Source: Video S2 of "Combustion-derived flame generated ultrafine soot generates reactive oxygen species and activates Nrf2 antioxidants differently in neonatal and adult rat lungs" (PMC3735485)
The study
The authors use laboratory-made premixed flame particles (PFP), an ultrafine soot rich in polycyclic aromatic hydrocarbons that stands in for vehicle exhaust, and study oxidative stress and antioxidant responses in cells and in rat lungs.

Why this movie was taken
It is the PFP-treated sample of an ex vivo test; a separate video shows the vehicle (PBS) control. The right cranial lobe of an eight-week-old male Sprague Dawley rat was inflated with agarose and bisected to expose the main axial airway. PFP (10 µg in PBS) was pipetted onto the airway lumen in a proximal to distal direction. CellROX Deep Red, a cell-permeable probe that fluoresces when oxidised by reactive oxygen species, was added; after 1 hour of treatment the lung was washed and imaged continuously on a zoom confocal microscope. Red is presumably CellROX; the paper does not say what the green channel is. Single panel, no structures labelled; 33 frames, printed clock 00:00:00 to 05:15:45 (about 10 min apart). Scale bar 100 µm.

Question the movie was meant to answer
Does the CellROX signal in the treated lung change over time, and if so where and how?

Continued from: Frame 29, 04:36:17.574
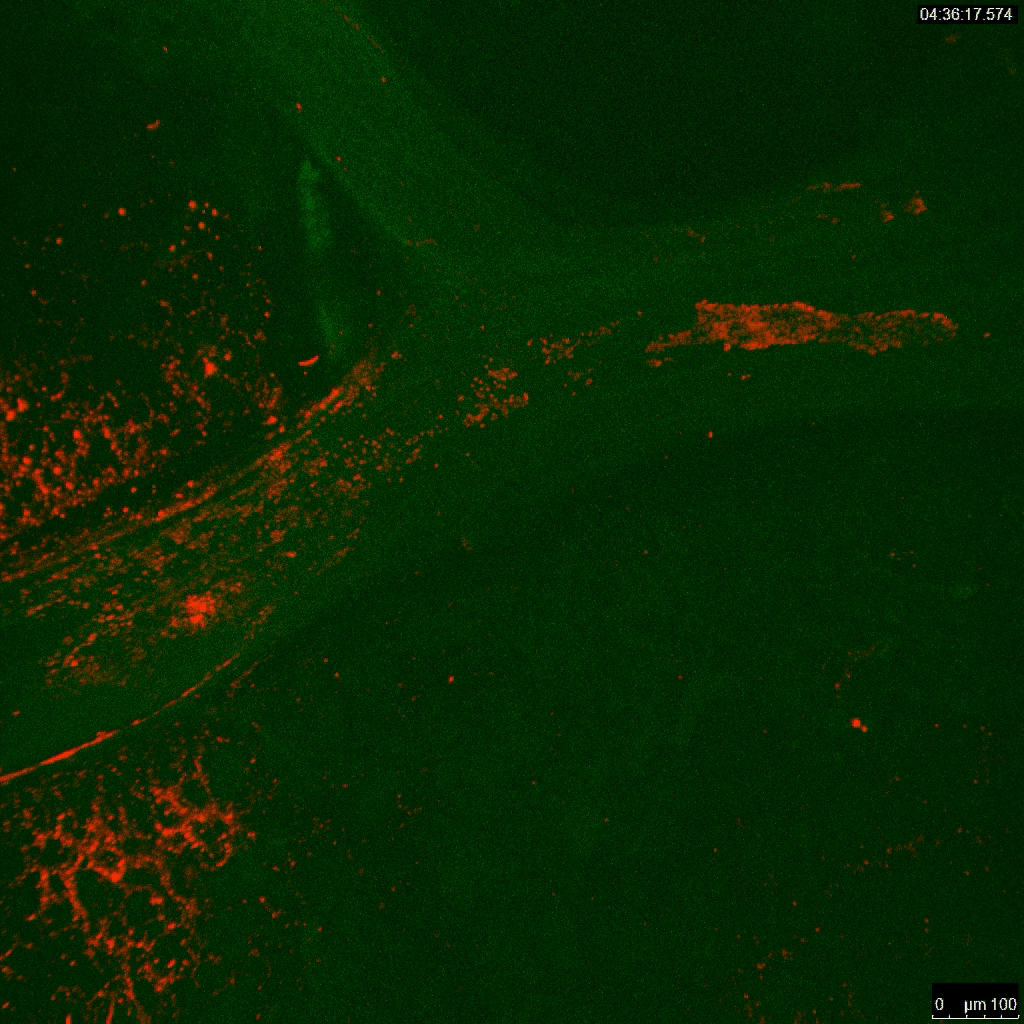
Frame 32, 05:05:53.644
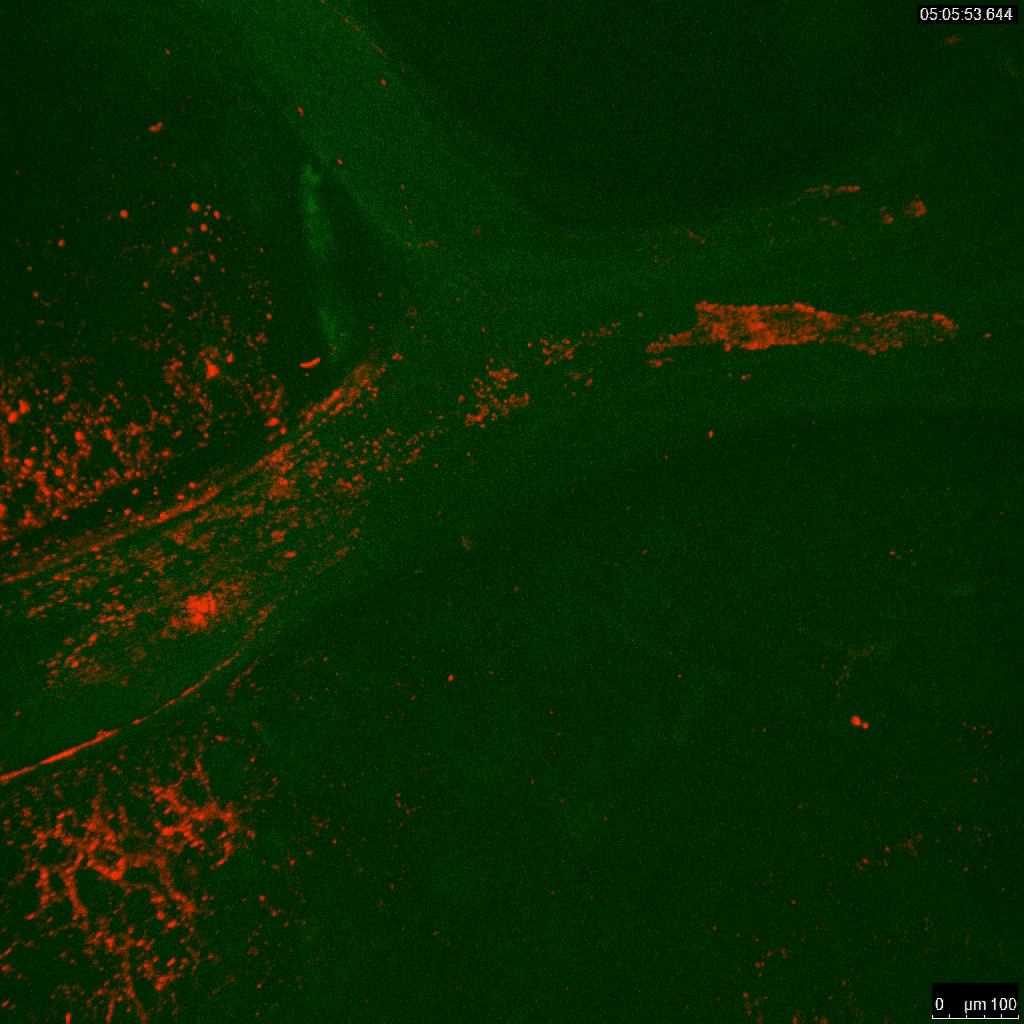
Most of the lung is now close to level, with slow oxidation continuing at a few sites. Over the last half hour the distant mesh, central clusters, airway margins and septal network gain only about 2 to 5%, and no established patch fades. The first patch still gains about 10%, largely around the compact focus, whose bright area expands by roughly another fifth. In distant parenchyma, faint specks keep increasing slightly in number and area. The tissue is almost motionless over this half hour, so sideways movement does not explain these gains, although a small change in depth cannot be excluded. Dark lining between the first patch and its nearer margin still persists.

Near-levelling in most regions at once makes a shared limit, such as falling unoxidised probe or loss of the metabolism that generates oxidants after hours ex vivo, more plausible than before. The compact focus argues against complete probe exhaustion, since it is still accumulating signal. Restored redox balance in other cells is also possible. The retained signal records where oxidation occurred, but where it is level it cannot show whether ROS production has stopped.

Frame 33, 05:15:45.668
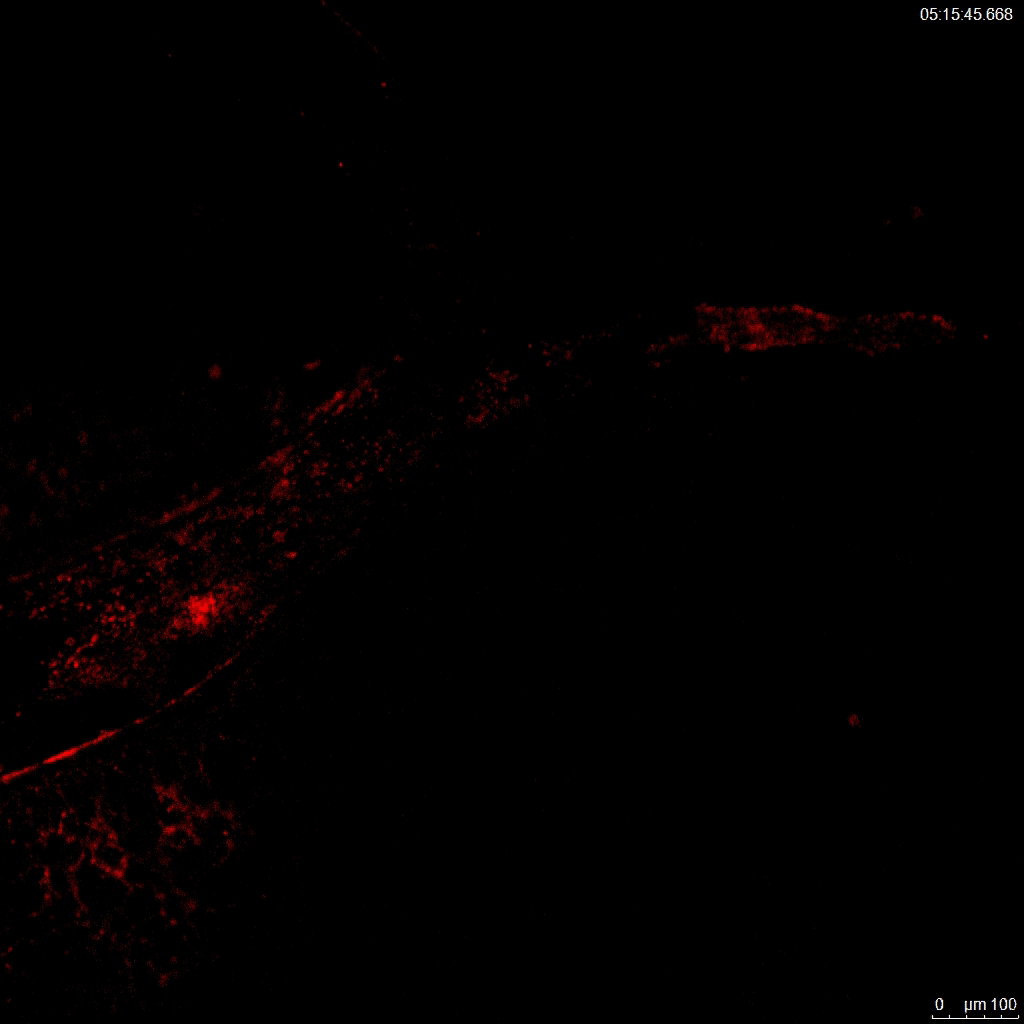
This last interval shows no believable change in the lung's redox state. The probe signal drops across airway and parenchyma within a single 10-minute step, and the second channel that outlined the tissue vanishes completely. Cells clearing or losing oxidised probe would not erase that other signal as well, so altered acquisition or display is the likely cause. The loss is very uneven: the compact focus and the nearer airway margin keep about 70%, the first patch about half, the distant mesh about a quarter, and the central clusters only about a tenth. Septal foci on one side almost disappear and isolated ones blur into faint discs. Granules in the first patch stay crisp, so the optical section has probably also changed in depth or tilt, favouring that part of the lining.

The surviving signal keeps the established map, with the compact focus, the airway margin and the distant mesh still in place and dark lining between them. The relative brightness of sites in this frame cannot be compared with earlier ones.

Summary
Airway lining cells may convert soot PAHs into redox-cycling products, which glutathione and antioxidant enzymes normally counter; oxidised CellROX accumulates where that defence falls behind. At clock zero, already an hour into exposure, only some two dozen specks and a line on the margin at one end of the airway were positive. Within 10 to 30 minutes separate foci appeared in neighbouring parenchyma, at the branch junction and in a distant stretch of airway. By 01:58 clusters between the two patches formed an interrupted strip. Both tissues then kept gaining: the distant mesh slowed from about 02:40, while the first patch, central clusters and septa continued at a falling pace. Sparse specks multiplied late in distant parenchyma. By 05:06 most regions were nearly level, but the compact focus in the first patch was still enlarging and some lining remained dark. Separate foci rule out one front for the whole field, yet the first patch did recruit outward along the airway, at roughly 4 to 6 µm per minute. The final dimming, with loss of the second channel, probably reflects altered acquisition or display.

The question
Yes, the signal increases throughout and slows. Half of the 05:06 level is reached in the distant mesh at about 01:50, in the first patch at about 02:20, in flanking septa at about 02:40 to 03:00, and in distant parenchyma only near 04:00. Frames 00:00, 01:19, 03:17 and 05:06 show this; 05:15 should be excluded. Display saturation is negligible, but gradual sharpening of the airway means focus may contribute. The PBS control also rises strongly, along airway margins and above all in parenchyma, so neither the rise itself nor the parenchymal part is specific to PFP. The visible difference is in the lining: scattered and fading after about 40 minutes in PBS, dense, patchy and persistent here. With one lung each, different magnification and different imaging intervals, that suggests a PFP effect without proving it.

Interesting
1. The lining holds dense, lasting patches beside dark cells, whereas PBS lining shows only scattered signal that fades. This could mean uneven particle deposition, or cells differing in P450 activity and glutathione. The patchiness is fairly certain, its cause is not. Test: track particles, then stain the same tissue for club and ciliated cell markers, CYP1A1/CYP2F and glutathione, in replicate PFP and PBS lungs at matched settings.

2. Recruitment moves outward from the first patch over about 450 µm in one and a half to two hours, while individual specks stay put. A dose or probe gradient, an injury or oxidant signal between cells, or a curved wall entering focus could each do this. The delay is moderately certain, the mechanism a guess. Test: image z-stacks, with labelled particles and extracellular catalase.

3. One compact focus in the first patch broadens in almost every frame, its bright area growing from about 300 µm² at 01:19 to about 2,500 µm² at 05:06, after most regions have levelled. It could be a particle aggregate stressing adjoining cells, or a dying group. Growth is fairly certain, its cause is not. Test: image particles, a viability dye and mitochondria together, with and without N-acetylcysteine.

